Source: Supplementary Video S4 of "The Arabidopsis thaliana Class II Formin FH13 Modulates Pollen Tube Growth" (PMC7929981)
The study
Formins are proteins that nucleate actin filaments. The authors study the Class II formin FH13 of Arabidopsis thaliana, using T-DNA insertion mutants and plants expressing fluorescently tagged FH13, and examine pollen germination, pollen tube growth and actin in tubes cultured in vitro.

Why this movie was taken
It is the wild-type control of a pair; the companion movie shows an fh13-1 mutant tube. One living pollen tube carries LifeAct-GFP, a marker of filamentous actin (green). Only the fluorescence channel is shown, in a single panel. Imaging was by spinning disc confocal microscopy with a 100× oil objective and 488 nm excitation; whether each frame is a single optical section or a projection is not stated for the movie. The printed clock runs from 0 to 120 sec over 25 frames, which is about 5 s per frame if evenly spaced. Scale bar 10 µm.

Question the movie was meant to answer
How are actin filaments arranged along a wild-type pollen tube, and does their arrangement change over two minutes?

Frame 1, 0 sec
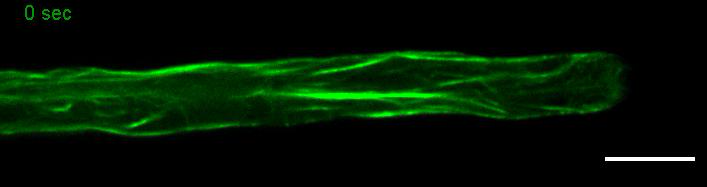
The pollen tube is a single cell that elongates only at its dome, where secretory vesicles fuse to add membrane and wall material. From other work, myosin XI motors haul organelles along actin cables, tipward near the cortex and back through the centre in angiosperm tubes. Formins build filaments for this array by nucleating and elongating actin; finer, rapidly turning-over filaments near the tip are thought to organise vesicle delivery. FH13 is intact here, so this tube sets the baseline for the mutant: how its actin is arranged, and how stable that arrangement is over two minutes.

At 0 sec the tube already holds a polarised array. LifeAct-GFP marks long, mostly axial cables along both flanks of the shank, and a thick bundle runs through the interior roughly 20–40 µm behind the tip. Toward the apex the cables give way to thinner, oblique filaments and a faint rim at the dome, with little filament signal inside it. Just behind the thick bundle, the interior has few cables and a diffuse haze, probably unbound probe or out-of-focus filaments; if this is one optical section, cables may simply lie outside it. Farther back, short curved pieces cross the axis. Growth and streaming cannot be judged yet.

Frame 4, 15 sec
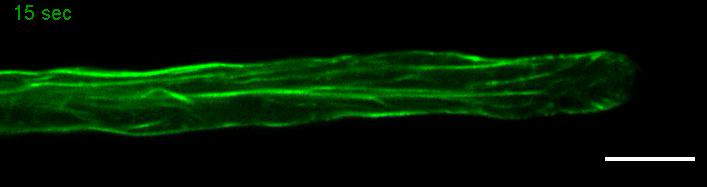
The tube is growing while its actin is rearranged inside a lasting axial layout. The dome advances about 1 µm while a bend in the rear shank stays put, so this is tip extension (roughly 4 µm/min, provisional over so short a time) rather than drift of the whole cell.

The thick interior bundle splits into two strands within 5 s, one veering toward the flank, and by 15 s thinner, longer cables run in its place. Its brightest stretch also shifts away from the tip, as central rearward streaming might carry it, but unbundling, turnover or movement out of focus could look the same. Cables now cross the formerly hazy interior, so its emptiness was not a fixed feature. Behind the apex, an oblique cable brightens at 5 s, thins and fades, while short filaments strengthen along the opposite flank.

The rear flank cables largely persist, perhaps because cortical attachment shields them from streaming. The dome still lacks thick cables.

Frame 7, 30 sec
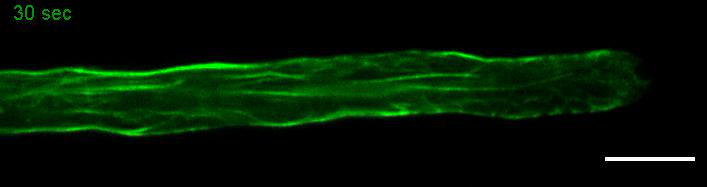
The tube keeps extending while it repeatedly rebuilds its interior actin, so the axial layout outlasts individual cables. At 15 s the central cables reach to about 10 µm behind the tip. By 20 s they are brighter, probably bundled, but stop bluntly almost twice as far back, with one strand veering toward the flank. By 25 s they dim, a neighbouring long cable is lost, and a loose tangle lies ahead of them. At 30 s thinner axial cables occupy the same zone, and one fine filament runs on toward the apex.

Severing followed by new assembly or re-bundling could do this, as could rearward streaming dragging cables back, or cables leaving and re-entering focus. The tangle favours real disassembly or buckling, but does not prove it.

Cables along the shank flanks stay bright throughout, strengthening the contrast between a durable cortex and a labile interior. One subapical flank patch fades as the dome advances roughly another 1 µm; its ragged faint edge makes the speed uncertain.

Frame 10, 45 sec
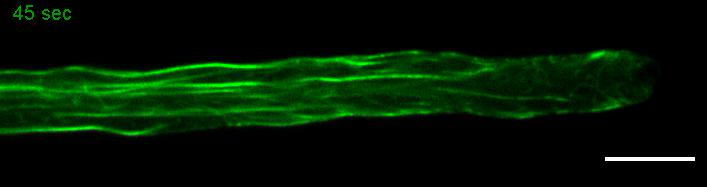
The tube keeps extending while its shank re-forms thick axial cables, so each interior rearrangement returns to the same layout. Mid-shank, where LifeAct-GFP was mostly haze at 30 s, two bright parallel cables appear within 5 s, and a fainter strand runs forward from them to the flank about 15 µm behind the tip. By 40 s that front link is reduced to short pieces. The outer cable stays in the interior and brightens, while a separate stretch of the neighbouring flank roughly doubles in signal. By 45 s the outer cable reaches forward to meet the flank about 18 µm back, and the rear interior also gains long parallel cables. Bundling of finer filaments by crosslinkers such as villin or fimbrin could do this quickly, as could sideways sweeping by streaming or movement into focus.

The apex stays free of thick cables. A fine oblique filament crosses the subapex at 40 s, and another runs centrally at 45 s, while short filaments brighten and fade along the shoulders, suggesting rapid turnover there. The dome gains roughly 0.7 µm.

Flank tracks are not fixed either: one mid-shank flank cable dims by about a quarter and looks patchy by 35 s, so these tracks keep their position better than their filament content.

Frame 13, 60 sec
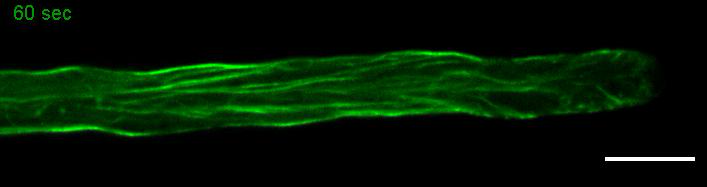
The shank replaces one long interior cable with many thinner ones, so the axial layout again survives loss of its members. The cable that reached a flank track at 45 s is reduced within 5 s to a short bright piece and flanking remnants, then disappears. Severing by ADF/cofilin or villin could act this fast, though the cable may partly have left focus. By 60 s fine, slightly oblique cables spread through the same zone. Meanwhile the flank cables there fill in and become more continuous by 55 s, possibly by gathering interior filaments.

Farther back, bright parallel cables give way to haze, and a cable with a hooked end appears at 55 s, as if buckled or dragged by streaming; it is gone by 60 s. In the subapex, filaments part around an oval, LifeAct-poor space about 7 µm long at 60 s, perhaps an organelle or vacuole.

Thick cables still stop short of the dome, but short oblique filaments now enter it, so the apex is sparse rather than filament-free. The dome advances about 0.5 µm in these 15 s, less than in earlier intervals, so growth continues, perhaps more slowly; the faint edge makes one short interval uncertain.

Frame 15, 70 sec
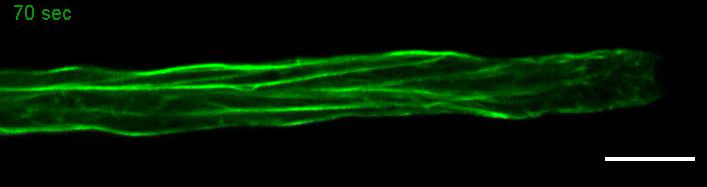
The shank swings back from many fine cables to a few thick ones, so bundling and dispersal appear to alternate within the same axial layout. Within 5 s a bright cable forms through the rear interior, and by 70 s it runs nearly 50 µm forward, slanting to meet a flank cable about 24 µm behind the tip. A sharp notch about 46 µm back suggests either buckling or two cables joined end to end. Crosslinking of existing filaments is more likely than growing so long a cable anew, because single filaments in pollen-tube shanks are reported to elongate at only about 0.4 µm/s [PMC4287052]. The interior as a whole brightens by about a tenth, so some filaments were also added or moved into focus.

Along the opposite flank, the mid-shank cable thins while an interior neighbour strengthens, perhaps through lateral exchange of filaments. Nearer the tip, ragged pieces on that flank become a more continuous cable.

The dome advances roughly 0.5 µm. Its oblique filament shifts, then is lost, leaving short filaments and bright spots: turnover there remains fast, without thick cables entering.

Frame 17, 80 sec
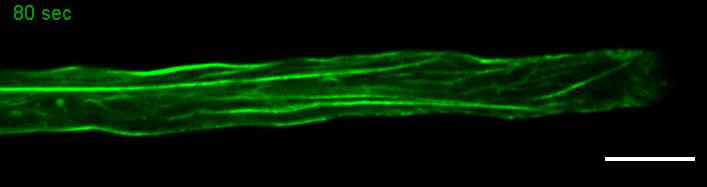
The shank straightens the long interior cable it has just built, while the subapex gains a long oblique filament. The notch about 46 µm back deepens into a slack loop by 75 s, with a faint strand seeming to bridge its ends, and by 80 s the loop is gone, leaving one taut cable. That favours buckling over a fixed end-to-end joint. Myosin pulling could have removed the slack, crosslinkers could have zipped it along the bridging strand, or the loop may have been severed while that strand took over.

Other cables exchange strength: a central bundle brightens at 75 s, then dims as a neighbour becomes the dominant cable, suggesting lateral merging. The opposite flank's bright mid-shank stretch thins, so cortical cables also lose filaments.

By 80 s an oblique filament about 12 µm long runs to the dome's shoulder, where a fainter oblique strand about 5 µm long lay nearby at 75 s. Even if it is the same one, growth of a single filament would need about 1.4 µm/s, well above the roughly 0.25 µm/s reported for apical and subapical filaments in pollen tubes [PMC4287052], so annealing, bundling or entry into focus is more likely. The dome gains perhaps 0.6 µm.

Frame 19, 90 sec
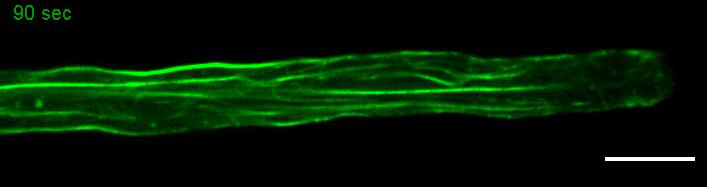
The shank breaks down the long interior cable it had just straightened and assembles another nearer the tip. That cable's front end falls back about 6 µm by 85 s. By 90 s it is kinked and frayed far behind the tip, with separate pieces and a hairpin-shaped filament ahead. Severing plus buckling fits this better than simple loss of focus, so its taut state was brief.

The oblique subapical filament leaves the dome's shoulder. At 85 s a similar strand ends about 6 µm farther back and converges with a central strand and a thicker cable. By 90 s the central strand is a straight cable nearly 30 µm long, while the thicker cable has dimmed. Crosslinkers probably zipped filaments from both into it.

A LifeAct-positive spot in the rear interior moves back at about 0.2 µm/s, consistent with slow central rearward transport, though its identity is unknown. The dome gains roughly 0.5–1 µm and still excludes thick cables.

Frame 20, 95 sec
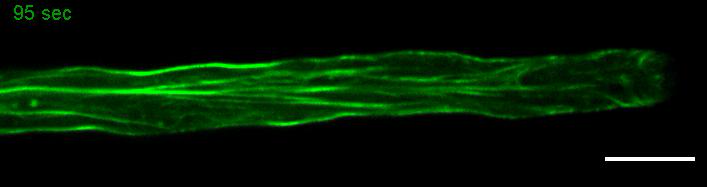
The shank zips two rear interior strands into one cable while taking apart the straight central cable it had built by 90 sec. About 58 µm behind the tip, strands that ran separately now share a thick trunk that forks tipward, its inner branch much brighter. Crosslinkers such as villin or fimbrin probably drew them together; a Y-junction fits zipping better than a focus shift alone. Ahead of the fork, the former 30 µm cable gives way to several finer, slightly oblique ones, so bundling and dispersal occur at once in different regions.

An arched filament appears at the subapex, and short oblique filaments strengthen inside the dome, probably reflecting fresh assembly or reorientation there. Thick cables still stay out, and the dome makes no clear advance.

The rear interior spot keeps moving back at roughly 0.15 µm/s, while a fainter spot near a flank appears to move tipward at a similar speed. If it is the same particle, this matches the opposed streaming lanes known from other pollen tubes.

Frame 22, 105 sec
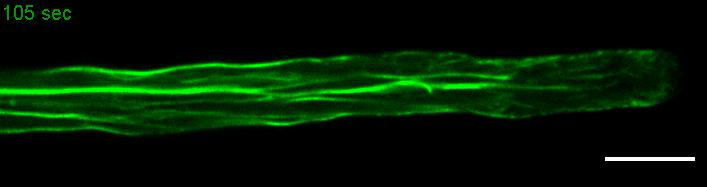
The shank gathers its rear interior strands into one thick trunk while the cable ahead breaks up or buckles. By 105 sec the trunk reaches to about 46 µm behind the dome, more than 10 µm beyond the fork of 95 sec. The fork's outer branch does not zip into it: that branch dims along its own track and stays apart. Instead the inner branch strengthens as weak neighbours disappear; about 47 µm back, five thin strands at 95 sec become one dominant cable with two faint ones. Summed LifeAct signal there rises only about 14%, so crosslinkers probably drew existing filaments together, with some added or moved into focus.

Farther forward, a central stretch bright at 100 sec becomes a bowed cable with a hooked free end about 28 µm behind the tip, and separate straight pieces lie just beyond it. Severing followed by curling, or myosin pushing the end into a buckle, could produce this; no continuous bright cable was seen breaking.

The subapex loses its arched filament by 100 sec, then a kinked one, and gains fine axial filaments. The dome's oblique filaments also fade, leaving a patchy cortical rim as the dome gains roughly 0.7 µm.

The rear spot keeps moving back, at about 0.2–0.3 µm/s, and dims, perhaps leaving focus.

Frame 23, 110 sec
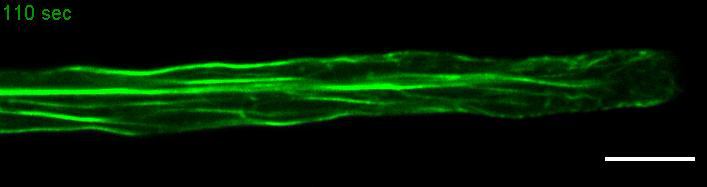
The shank loosens the front of the trunk it had just gathered, while a parallel cable strengthens beside it. The trunk's last 8–10 µm becomes broader and dimmer, so tight packing there lasted only about 10 s. A thin, straight cable now runs about 42–54 µm behind the dome, along the track where the fork's outer branch had dimmed. Filaments may have peeled off the trunk into it, but the trunk loses only about 5–10% of its signal there while the surrounding interior gains about a tenth. Filaments added by assembly, or entering focus, must therefore contribute. The trunk farther back stays bright, so the change is local.

Ahead, the bowed cable loses its hooked end, and straighter, slightly oblique cables overlap there. Its slack may have been pulled out, or the hook severed and replaced. On the opposite side of the trunk, another filament now ends in a bend toward the flank.

Fine axial filaments reach to within about 9 µm of the tip, and short oblique ones reappear in the dome and along its shoulder, supporting rapid turnover there. The dome makes no clear advance. The rear spot is no longer visible, as expected if it left the field.

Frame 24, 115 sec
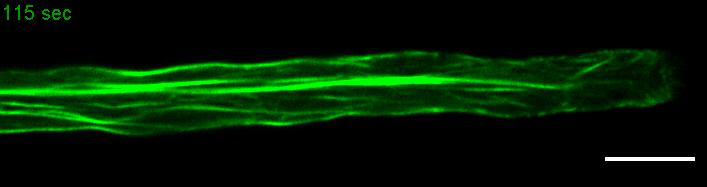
The shank re-bundles the interior actin that was loosening at 110 sec, now nearer the tip. Within 5 s the overlapping oblique cables ahead of the trunk become one thick bundle, brightest about 26–41 µm behind the dome. It tapers into a thin strand ending roughly 13 µm from the tip, and its rear joins the trunk, which now forks about 55–60 µm back. Crosslinkers probably zipped filaments together, joining separate cables into a nearly continuous track. Zipping alone would only redistribute LifeAct signal, yet this stretch brightens by about 9% while the dome does not, so filaments were also added, by assembly or by entering focus.

The neighbouring interior filament meanwhile shrinks to a short, faint piece, through severing, capture by the bundle or loss of focus. In the rear, several strands converge on a flank cable, while the opposite flank cable dims and frays, so filaments may pass between interior and cortex.

An oblique filament brightens from the subapex toward the dome's shoulder, much like that at 80 sec. The dome still excludes thick cables and makes no clear advance.

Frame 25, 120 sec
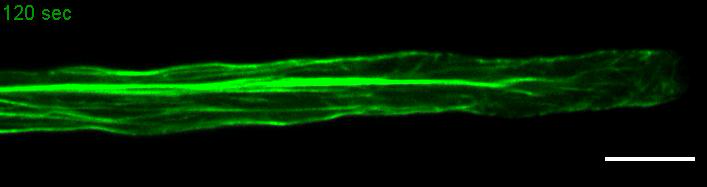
The shank packs and thickens its central bundle while that bundle loses its front. The two strands that ran side by side about 41–52 µm behind the dome at 115 sec now form one broad bundle with several strands still resolvable, as if crosslinkers are drawing them together but have not packed them fully; PLIM2 proteins make thick, loose bundles and fimbrin 5 thin, tight ones in vitro [PMC6556835]. The interior there brightens by about 16% in 5 s, so filaments are being added or entering focus as well as gathered. The nearby flank cable thins and splays, so it may be giving up some. At the front, the single straight strand becomes a short fork about 16–20 µm from the tip, probably through fraying or severing, and the oblique subapical filament is largely lost.

The dome gains perhaps 0.4 µm, for roughly 6 µm over two minutes, an average of about 3 µm/min.

In this wild-type tube the axial shank, finer subapex and cable-free dome persist, while individual cables are remodelled within seconds. The movie alone cannot assign any of this to FH13.

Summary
The pollen tube extends at its dome while actin cables behind it serve as tracks, known from other work to carry myosin-driven organelles. Over 120 sec the dome advances about 6 µm while a bend in the rear shank stays put, so this is growth. LifeAct-GFP shows axial cables along the shank, thinner oblique filaments in the subapex and no thick cables in the dome.

Within this layout, interior cables change every 5 s. The thick bundle at 0 sec splits by 5 sec. A long cable joins a flank track at 45 sec and disperses by 60 sec; another forms by 70 sec, straightens at 80 sec and breaks up by 90 sec. Rear strands gather into a trunk between 95 and 105 sec, and by 120 sec one broad central bundle dominates. In the rear shank, flank tracks hold their position and brightness longer than interior cables; nearer the tip they change faster. Crosslinking, severing and myosin pulling probably drive this, with filaments added or lost by assembly, turnover or focus changes.

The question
Actin cables run mostly lengthwise along the shank, at the flanks and through the interior. They thin into oblique or fine axial filaments behind the tip, and the dome holds only short filaments and a patchy rim (0, 45 and 80 sec). This zoned layout persists to 120 sec, but individual cables do not: the interior bundles at 0, 80, 105 and 120 sec differ in position, thickness and length. The movie answers clearly that the general arrangement lasts while its members change. It answers only partly how they change, because 5 s sampling and an unstated optical depth leave assembly, bundling and focus shifts hard to separate. The fh13-1 tube in the companion movie also has axial cables that change between frames and grows at about 2.8 µm/min, so one tube of each cannot show FH13's role.

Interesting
Gathering and dispersal alternate, and the last round also adds signal. Five thin strands condense into one trunk between 95 and 105 sec with little local gain, as crosslinking predicts. From 100 to 120 sec, however, LifeAct signal in bright cables rises by about half while diffuse signal and the dome hardly change, so zipping alone is not enough. New assembly, or filaments entering focus, may add to it; moderately confident of the gain, less of its source. Thick shank bundles are described elsewhere as stable [PMC6321563], and high Lifeact levels cause bundling in tobacco tubes [PMC5540898]. Test with faster volumetric imaging, another actin probe and villin, PLIM2 or fimbrin mutants.

Cables show slack and tension. A loop at 75 sec gives way to a taut cable by 80 sec, and a free end hooks at 105 sec. Myosin forces may buckle and straighten them; moderately confident of buckling, less of its cause. Test by imaging pollen myosin XI mutants or acute myosin inhibition, if specific.

Growth slows modestly, from about 3.8 µm/min up to 45 sec to about 2.8 µm/min afterwards. This could be part of a growth oscillation (a period near 49 s is reported for one oscillating Arabidopsis tube [PMC5853864]), coupling between bundling and growth, or light damage. Moderately confident of the slowing, low confidence in any cause. Test with a membrane marker, longer movies and lower light doses.

